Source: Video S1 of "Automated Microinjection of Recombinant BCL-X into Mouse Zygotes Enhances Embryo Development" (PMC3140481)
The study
The authors build a robotic system that injects mouse zygotes (fertilized one-cell eggs) under an inverted microscope with a digital camera, and use it to deliver a recombinant protein, BCL-XL, into zygotes to test its effect on early development in culture.

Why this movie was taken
It is a technical demonstration of one part of the system, a microfabricated glass device meant to hold zygotes for injection. The device has micrometer-sized through holes to which a fine vacuum is applied from below. The file opens with a drawing, probably a schematic of the device (its colours are not explained), and ends with greyscale transmitted-light microscopy of cells on the device. No fluorescent marker is visible in the supplied frames. Mouse embryos are about 100 µm across. Mouse strain, frame interval, playback speed and scale bar are not given, and no clock is visible in the supplied frames.

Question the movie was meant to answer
How is the glass device arranged, and what happens to zygotes placed on it when vacuum is used?

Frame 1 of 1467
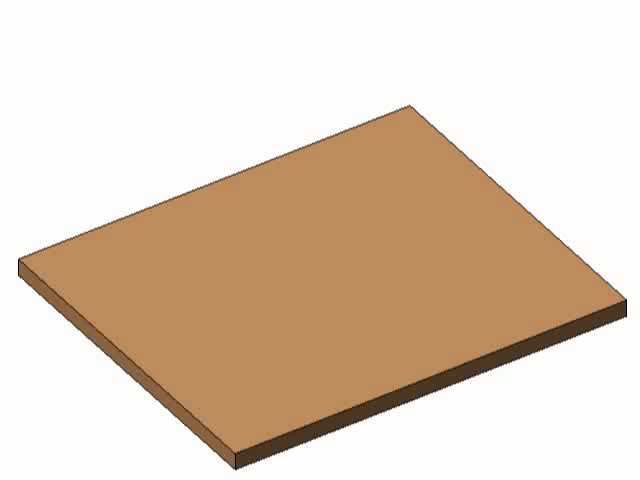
The system is the mouse zygote, the fertilized one-cell egg, together with the glass device that will hold it. A zygote is a large, nearly spherical cell inside the zona pellucida, an elastic glycoprotein shell, with polar bodies in the fluid-filled gap beneath that shell and, for much of the one-cell stage, two pronuclei carrying the parental genomes. In culture it floats free and rolls at a touch, so a needle tends to push it away rather than pierce it. Gentle suction from below should draw fluid through each small hole, carry a nearby zygote onto it and press the zona against the rim. The zona can take that load while the plasma membrane inside stays largely shielded, provided the vacuum is weak. The wider study uses such immobilized zygotes to deliver BCL-XL, a protein known from other work to protect mitochondria and block apoptosis; this movie tests only the holding step.

No living cell is present yet. The opening drawing shows a plain, unbroken slab, probably the glass substrate before its holes are shown, so it says nothing about zygote health, stage or response to vacuum.

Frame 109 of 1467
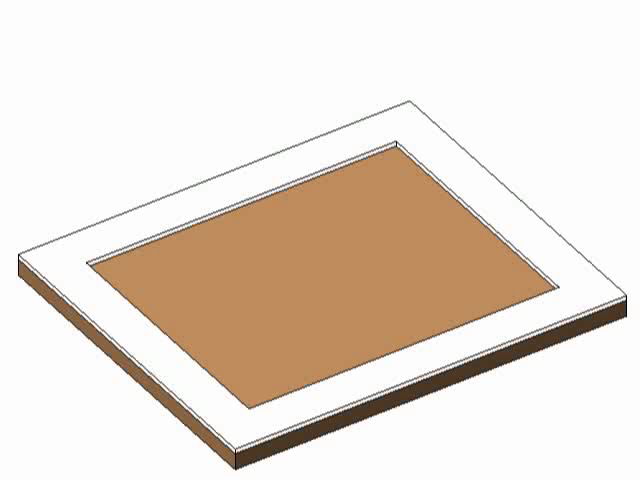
No zygote has entered yet, so nothing here bears on how the embryo responds to suction; the drawing is still building the device. A thin, unbroken sheet comes down onto the slab, and once it has settled a large rectangular opening appears in it, leaving a frame around exposed slab. Because the opening appears only after the sheet is in place, this probably depicts a fabrication step: a masking layer is laid down and patterned, so that etching can thin or hollow only the exposed area. The frame could instead be a spacer walling off a shallow chamber.

Either reading could matter for the zygotes later. A recess shared by all the holes would spread one weak vacuum beneath every embryo, so each zona would feel a similar pull. No hole or vacuum line is drawn yet, so this remains a guess, and my earlier identification of the slab as the glass substrate is still unconfirmed.

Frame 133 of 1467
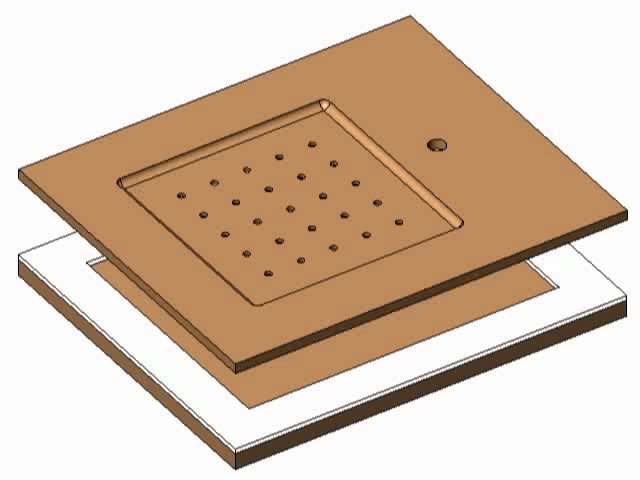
No zygote is present yet, but the drawing now shows where embryos would sit: a second plate above the framed slab carries a shallow recess with a regular five-by-five grid of small holes. The recess would probably keep a drop of medium and its zygotes together, while each hole offers one embryo a seat. For the zona to bridge its rim, a hole must be clearly narrower than the roughly 100 µm embryo; the drawing has no scale to check this.

The frame now looks more like a spacer than the etching mask I favoured earlier, because the plate is poised to close its opening into a thin chamber. The single larger hole lies outside the recess but above that opening, so it is probably the vacuum port. One chamber would then pull on all 25 seats together, although unoccupied holes would leak medium and weaken the hold on captured zygotes.

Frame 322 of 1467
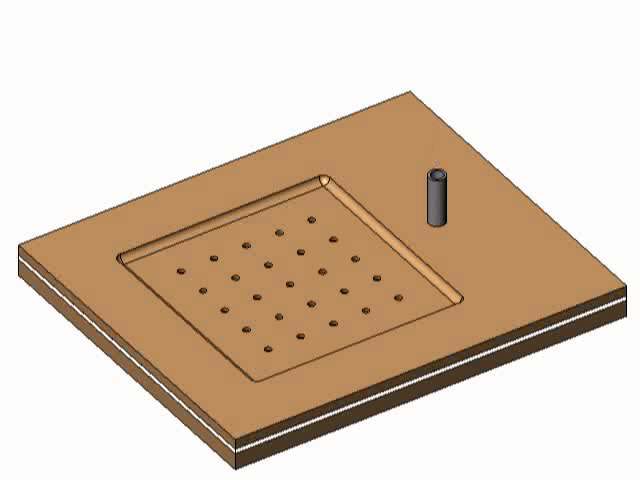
No zygote has arrived yet, but the drawing now completes the suction path that would hold one. The perforated plate settles onto the frame and closes a thin chamber, so the frame is a spacer and my etching-mask reading can be dropped. A hollow tube then drops into the larger hole, and an arrow pointing out of its open end appears briefly, supporting that hole as the vacuum port.

Although the tube enters from above, its suction would reach the embryos from below: medium would run down through the 25 seats, across the chamber and out. A zygote carried onto a seat would largely plug it, and the pressure difference across the hole would then press its zona to the rim. Placing the tube to one side probably leaves the recess open to the needle from above and the optical path clear below, as an inverted microscope needs. No flow or capture is shown yet.

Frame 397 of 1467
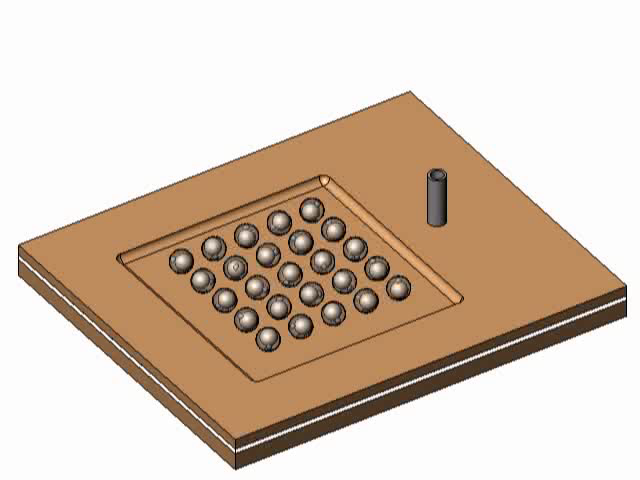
The drawn zygotes now occupy all 25 seats, one per hole, which is the ordered array the device is meant to create. Arrows leave the open tube before they appear, so suction is shown starting first and the embryos are held afterward. They appear together in place, with no approach drawn, so the drawing gives the intended result but not how a zygote reaches a hole, how long that takes or how often a seat stays empty.

Each zygote is drawn as a smaller ball inside a clear shell, probably the cell within its zona, and a small bump in the gap is probably a polar body. It faces different ways from embryo to embryo, and upward in one, suggesting that suction fixes position but not orientation. Each embryo is about three times as wide as its hole, so the zona could bridge the rim without being drawn through, if the proportions are realistic.

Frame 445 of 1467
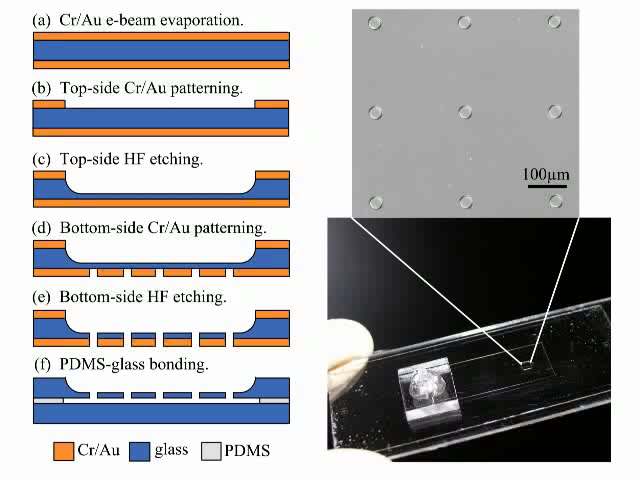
No zygote is on the device yet, but the real seats can now be measured against the embryo. By the scale bar each hole is roughly 35 µm across, about a third of a 100 µm zygote, so the zona should bridge the rim with only a small patch exposed to suction, supporting the drawn proportions. Holes lie about 230 µm apart, leaving more than an embryo's width between neighbours, probably so the needle can reach one without disturbing the next.

The legend confirms that slab and perforated plate are glass and the spacer PDMS, a silicone rubber. Metal masks and HF etching belong to making the plate: one etch hollows the recess, a second opens holes through its thin floor. A thin, transparent floor should resist flow little and let light through to the zygote. The block on the photographed slide is probably the vacuum connector, with a channel running beneath the array.

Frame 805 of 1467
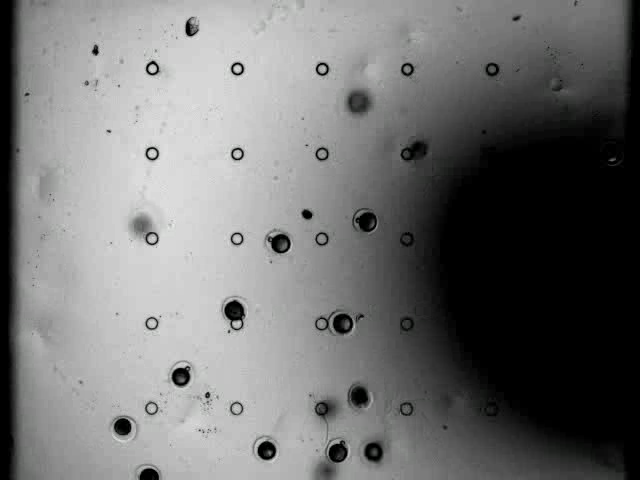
Live zygotes are now on the device but not yet held: about a dozen lie scattered between the seats, many toward one end of the array, and none is centred on a hole. Two sit beside or partly over a rim without being drawn on, so the vacuum is probably off or too weak to move them. Each is a dense cell inside a clear zona, dark probably because its cytoplasm refracts light rather than because it is unhealthy. Several show a small body in the gap, probably a polar body, pointing in different directions as expected for free zygotes.

Several blurred bodies may be embryos still sinking through the medium or debris at another depth. The large shadow is probably an out-of-focus transfer pipette that has just released the batch. Here the zona is only about twice as wide as a hole, so my earlier estimate of a third of an embryo's width per seat was too small.

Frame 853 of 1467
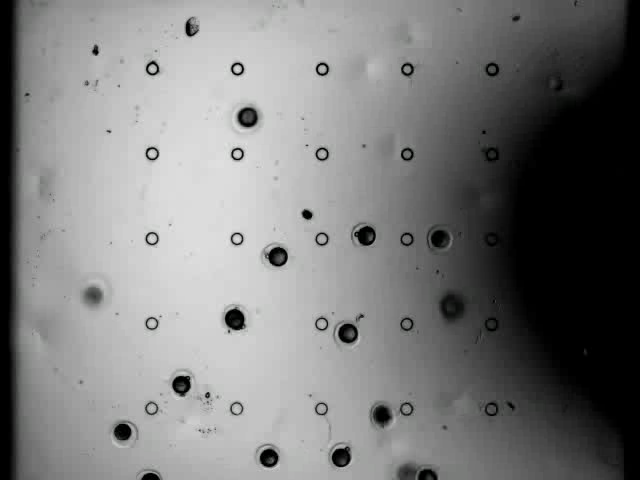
The zygotes are still settling and drifting in moving medium, not being pulled onto their seats. Two of the blurred bodies have sharpened into a dense cell inside a clear zona, confirming them as sinking zygotes; others remain out of focus above the floor. The suspended embryos travel farthest, while those near the glass creep by about half a diameter or less, as expected where fluid slows beside a wall. The upper embryo also slows as it comes into focus.

One zygote now nearly covers a hole, but its neighbours drift the same way, and another moves away from a hole it had been almost touching. That covered seat therefore probably reflects chance drift rather than capture, and the vacuum still appears off or ineffective. The large shadow withdraws, supporting the pipette reading; its release and withdrawal probably stirred the medium. The zonae remain round and show no sign of strain.

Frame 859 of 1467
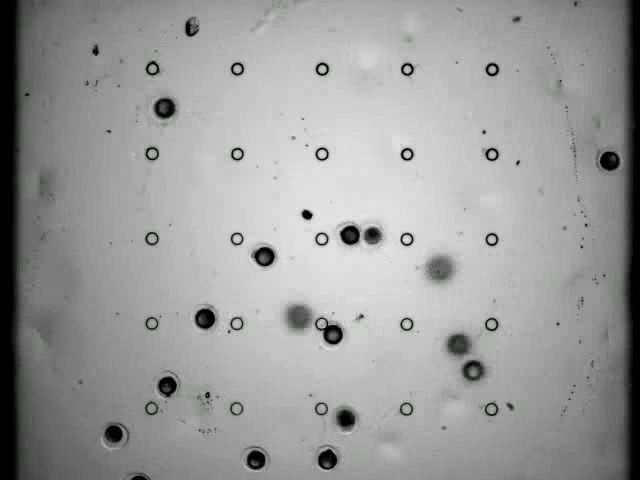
The zygotes are still free and carried by the medium, and several now pass over or leave seats without being caught. The embryo that had nearly covered a hole drifts about 75 µm off and re-exposes it, supporting chance drift over capture. Another passes over a seat and stops beside a neighbour, while one suspended embryo crosses much of the array. Suction is therefore probably off, or too weak to beat the flow.

All travel away from where the pipette stood, so its withdrawal probably drives the current. Most of the lowest embryos creep only about 25-40 µm while the upper one moves almost a full hole spacing, so its earlier slowing did not mean it had settled. Near the glass, some polar bodies shift or disappear from view, probably because the zygotes roll as they drift.

The clearing shadow reveals more zygotes, some still out of focus above the floor, while one suspended embryo leaves the view. The zonae still look round.

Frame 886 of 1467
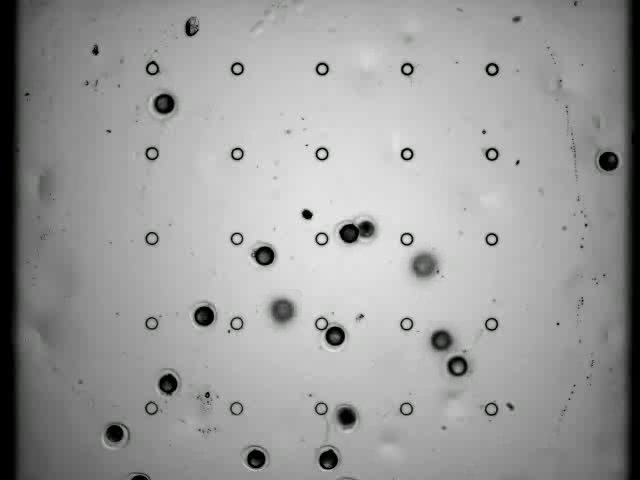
The current carrying the zygotes is dying away, leaving them to sink through nearly still medium. The suspended embryos first surge about 50 µm farther, recoil by roughly 15 µm, then only creep. This shared recoil points to fluid rebounding after the pipette's withdrawal, probably the drop settling, rather than to forces at individual seats. Several suspended zygotes also sharpen, consistent with continued sinking, while most already on the glass hardly move.

No seat captures an embryo. The most telling is a zygote whose zona overlaps the rim of a hole: it shifts only a few micrometres, and away from the opening. With little current left to oppose suction, the vacuum is now more likely off or negligible than simply outcompeted, as I had allowed. Near the array's centre, one sinking embryo slides partly over its neighbour's zona, so it must lie higher and may come to rest against it. Suction would need to separate such pairs to fill single seats.

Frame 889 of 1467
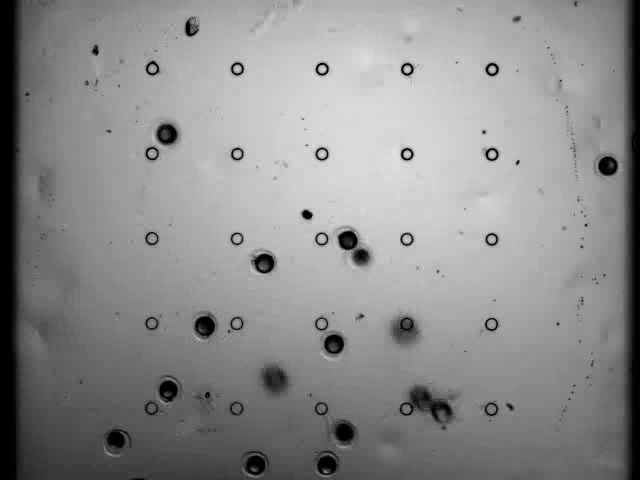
A new, fast current sweeps the zygotes along the array in one direction, so the still medium I described was only a lull. The pull depends on height: blurred, suspended embryos travel about 130-190 µm, while those near the glass mostly move 15-30 µm, as expected where wall drag slows the fluid. The zygote nearest the far end of the array moves about 80 µm and has probably not fully settled.

No seat pulls against this flow. One suspended embryo passes above a hole, and the zygote overlapping a rim slides clear of it. Suction would draw embryos toward their own nearest holes, so a disturbance of the drop is more likely; the medium also darkens toward one side, perhaps because an instrument is returning.

In the central pair, the upper zygote swings around its neighbour to another side. The two are therefore not stuck firmly together, which favours later separation.

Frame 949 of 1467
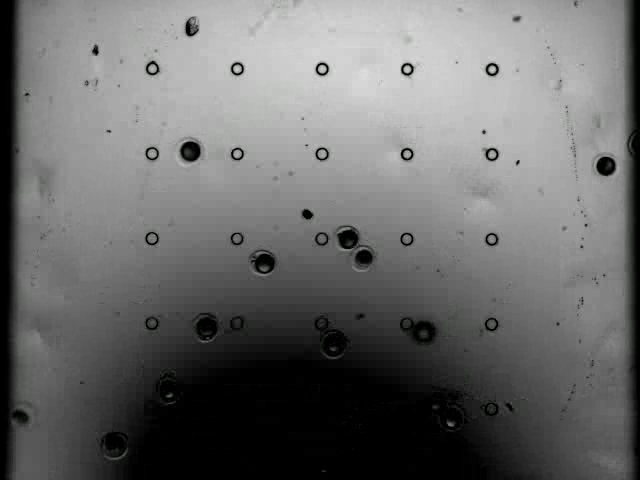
The current sweeping the zygotes carries on briefly, reverses, then fades to a creep. The two highest embryos first travel about 175-195 µm more, nearly a full hole spacing, rebound part of the way, then drift slowly back, while most near the glass shift less than 20 µm. The zygote beside a seat near one corner is carried clear and comes to rest between two holes.

One suspended embryo drifts directly over a seat in this quiet spell, but it stays blurred and keeps creeping, so it was probably passing well above the hole rather than being caught. With little flow to resist, this again suggests the vacuum is off or negligible.

In the central pair, the surge opens a gap between the zonae; the upper embryo then sharpens as it sinks and returns to touch its neighbour. They meet by drift, not adhesion.

Finally, a large shadow returns, confirming that an instrument, probably the pipette, is approaching, and one suspended embryo is pushed nearly 100 µm as it does. The shadow now hides several zygotes, so their positions cannot be judged.

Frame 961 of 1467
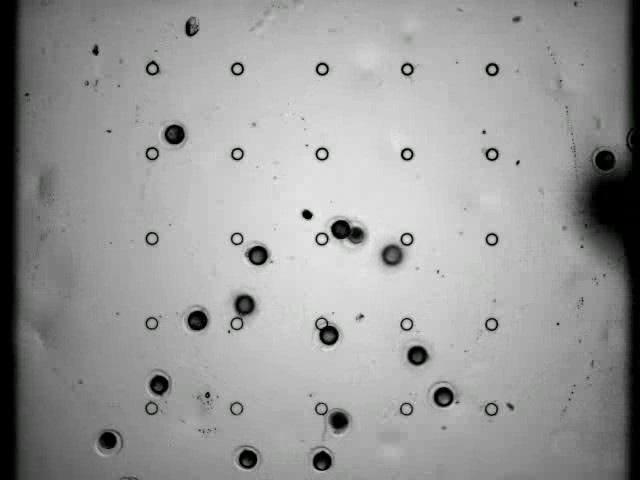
The zygotes remain free while two pushes of medium in different directions carry them across the seats, then leave them almost still. First, as the large shadow clears from beyond the fifth row, all visible embryos move toward the first row, away from where it stood: a suspended one travels about 200 µm, while most near the glass shift about 10-20 µm. A slender, blunt-ended shadow, probably the pipette, then draws off to one side and the embryos move the opposite way, two blurred, suspended zygotes by about 120-130 µm. Motion then stops apart from a recoil of roughly 10 µm, the same height-dependent push and rebound as before, so the instrument's movement probably drives both flows.

A zygote in the fourth row now lies partly over a rim, but it moved in step with its neighbours and stays off-centre. Two suspended embryos also pause beside seats without being drawn in, so the vacuum still appears off or negligible.

In the central pair, the zonae overlap again, so the two must lie at different heights. The clearing shadow shows about 17 zygotes in view, with round cells and zonae and no visible damage from transfer.

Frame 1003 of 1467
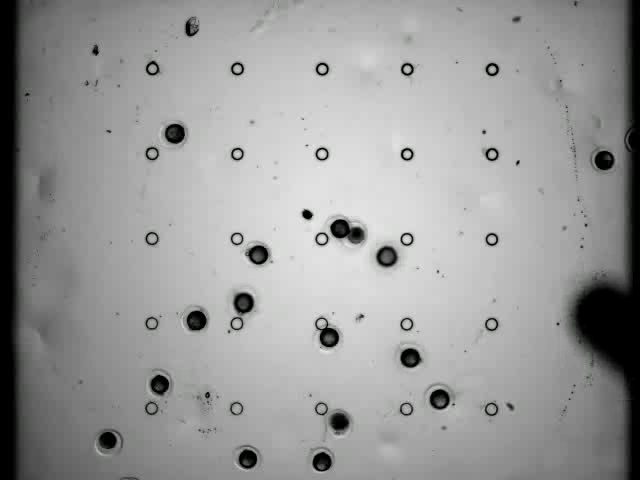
The zygotes are now settling in almost still medium, with no seat drawing one in. Two suspended embryos sharpen as they sink toward the glass, one near the third-row seats and one just above a fourth-row seat. Neither moves onto its nearest hole; the first creeps about 15 µm away from it. The zygote overlapping a fourth-row rim also slips a few micrometres outward, again suggesting that the vacuum is off or negligible.

Only embryos on the instrument's side of the array drift noticeably, about 10-25 µm, slowly and in a similar direction, probably in a weak residual current. The instrument leaves, returns and moves alongside the array, yet even the zygote nearest it barely shifts. Its motion alone therefore does not always drive strong flow, as I had implied; earlier surges may have needed faster movement, greater depth or expelled fluid. The central pair stays overlapped, and the zonae remain round.

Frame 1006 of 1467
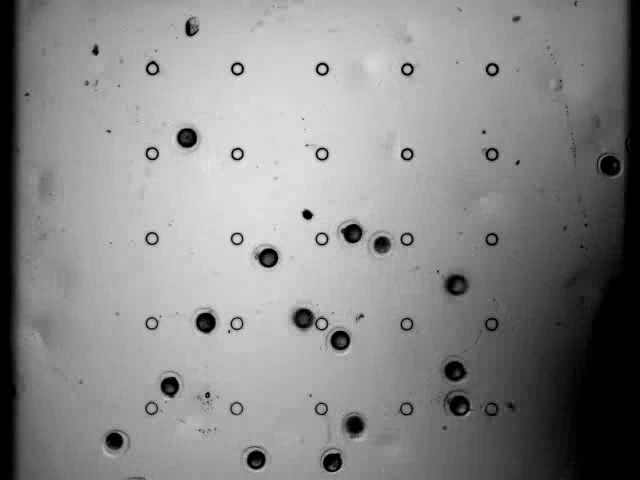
A new fast surge carries all the zygotes in one direction across the array, toward the side where the instrument's shadow suddenly broadens. The pull again grows with height: two suspended embryos travel about 170-200 µm, while most near the glass shift only 15-35 µm. One sharply focused zygote near a fourth-row seat moves about 125 µm, so sharp focus alone does not prove that an embryo has settled.

The instrument probably drives this flow by dipping into or dragging the drop. Drawing medium in is also possible, because the embryos move toward it this time rather than away.

No seat captures a zygote. The one overlapping a fourth-row rim slides clear, and a suspended embryo stops short of that same seat, so the vacuum still appears off or negligible. The central pair separates as the fainter embryo travels about twice as far as its partner, further evidence that their zonae were not firmly stuck together.

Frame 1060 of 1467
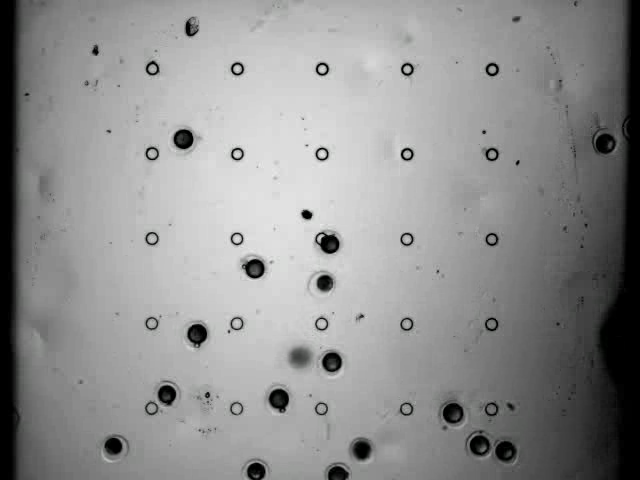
A slow, sustained current now carries the zygotes past the seats, while the highest ones keep sinking. Most drift toward and beyond the fifth row, but the embryo near the instrument-side edge moves the opposite way, so the medium is probably circulating as the shadow retreats. Zygotes near the glass mostly shift 10-70 µm. One that started blurred near the right-hand fourth-row seats travels about 350 µm, slowing as it sharpens, as expected for an embryo sinking into slower fluid.

A new, strongly blurred body, probably another suspended zygote, crosses a fourth-row seat's edge without slowing into capture. Of two neighbours near the fifth-row corner, one slides partly over that seat and leaves again, ending beside its partner.

The zygote now overlapping the central third-row hole drifted there gradually and sits off-centre, so it is probably not captured. Polar bodies become visible beneath two embryos, probably as they roll. The vacuum still appears off or negligible.

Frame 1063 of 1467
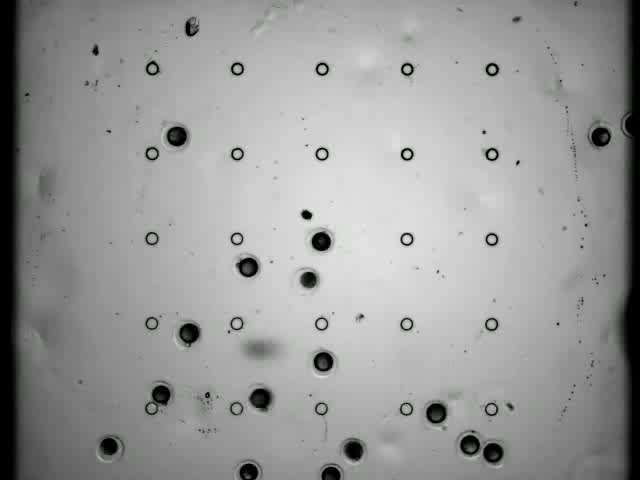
A brief pulse of medium now pushes all the zygotes the same way, away from the instrument as its shadow draws back, replacing the slower, probably circulating drift. Withdrawal probably displaces the drop again. The height rule holds: the strongly blurred zygote, highest in the medium, travels about 110 µm and is smeared by its own speed, while most near the glass shift 15-35 µm. A few move 45-50 µm, probably because they still ride slightly above the floor.

The zygote beside the central third-row hole now lies almost centred over it and hides the seat. It moved about 25 µm, no more than neighbours with no hole beneath them, so the pulse could have put it there without suction. Staying put during the next surge would be the real test of capture. Another zygote slides closer to a fifth-row corner seat but remains off-centre. The vacuum therefore still has no demonstrated effect.

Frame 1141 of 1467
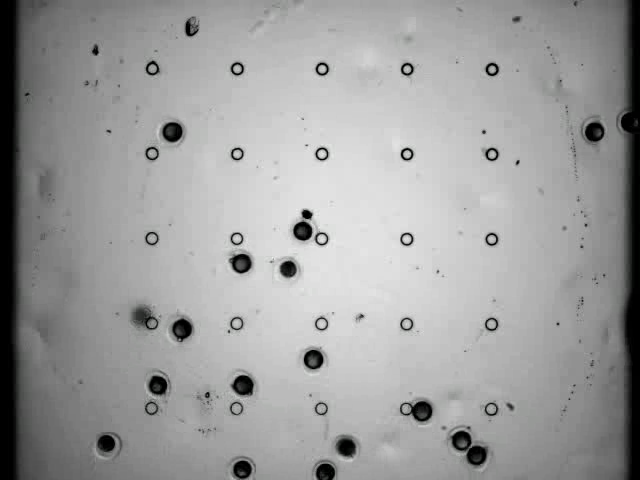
The zygotes fail the capture test: the one centred over the third-row hole is carried off within the first frames, uncovering the seat. It ends about 60 µm away beside a dark particle that stays put on the glass. The seat therefore probably never held it, and suction still looks absent or too weak.

The earlier pulse first carries on, sweeping the highest, blurred zygote about 320 µm while most near the glass shift 10-30 µm. That zygote then recoils slightly, and the rest nearly stop. Even in this lull, embryos overlapping fifth-row rims are not drawn to centre. Late on, a weaker push at right angles lifts two of them clear of their seats toward the fourth row and moves the blurred one about 70 µm; its source is not visible.

The pair near the fifth-row corner closes up as one swings around the other, while a small body, probably a polar body, appears and disappears beneath one zygote, suggesting rolling.

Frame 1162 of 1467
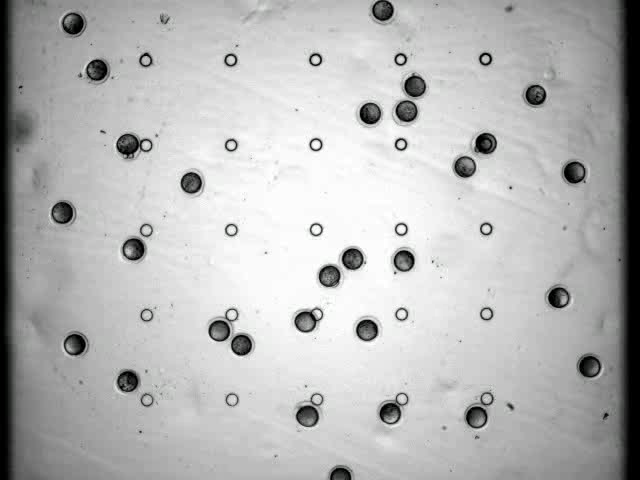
The zygotes are first rocked back and forth by the medium, then the movie cuts to a separate moment, so no embryo can be traced across it. Before the cut, the highest, blurred zygote is pushed about 115 µm, then swings to and fro for several more strokes of about 160-170 µm at first, shrinking to about 70 µm. Those near the glass sway in step, including those beside seats, their strokes dying from about 15-35 µm to about 5 µm. Such shared, decaying oscillation is what a disturbed drop does as it sloshes to rest, and steady suction would not reverse. The trigger is not seen: the dark edge of the instrument at the margin barely shifts.

After the cut, about 29 zygotes lie scattered, nearly all in focus and so probably settled; embryos now outnumber the 25 seats. Brighter light makes their cytoplasm look paler and granular, supporting optics rather than ill health as the cause of the earlier darkness. One zygote sits centred on a second-row seat, its rim visible through the cell, while several others only overlap rims. One still moment cannot separate capture from chance.

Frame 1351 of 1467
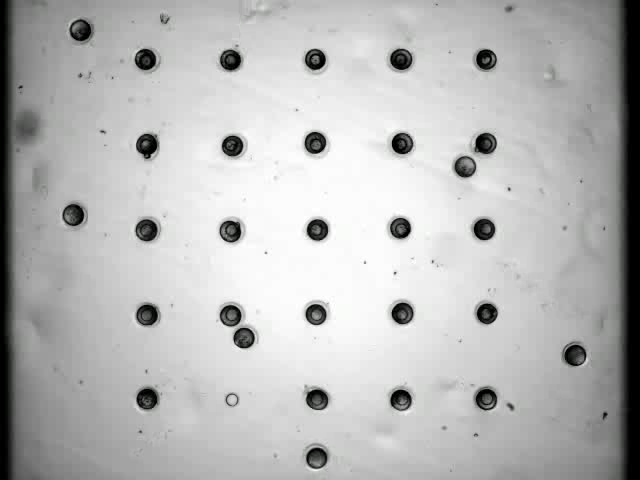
The zygotes are now drawn onto their seats, the first clear effect of suction: 24 of 25 holes each hold one embryo. Unlike the earlier shared drifting, neighbours move in different directions, each toward an open hole. Only those within a few tens of micrometres of a hole move at first and fill about nine seats, while distant ones stay still to within about a micrometre. Then the distant ones set off together around frames 1240-1265 and are seated from as far as about 290 µm, speeding up as flow steepens toward a hole. That common start suggests the vacuum was strengthened, or that open holes drew harder as others were plugged. One zygote is smeared as it reaches a third-row seat, so the final approach is fast.

Filled seats stop competing. In the central pair, one zygote plugs a hole and its partner then goes to the next open one; a first-row cluster also splits among separate seats. This supports the zona sealing the rim. The last first-row seat is taken by a thirtieth zygote that enters from outside the view.

One fifth-row seat remains empty, though an embryo below the array is speeding up roughly toward it. Three unseated zygotes outside the array creep inward by about 25-50 µm, and two extras stay beside occupied seats, perhaps held by leakage there. Captured cells and zonae remain round with no visible rupture, but this does not establish later viability.

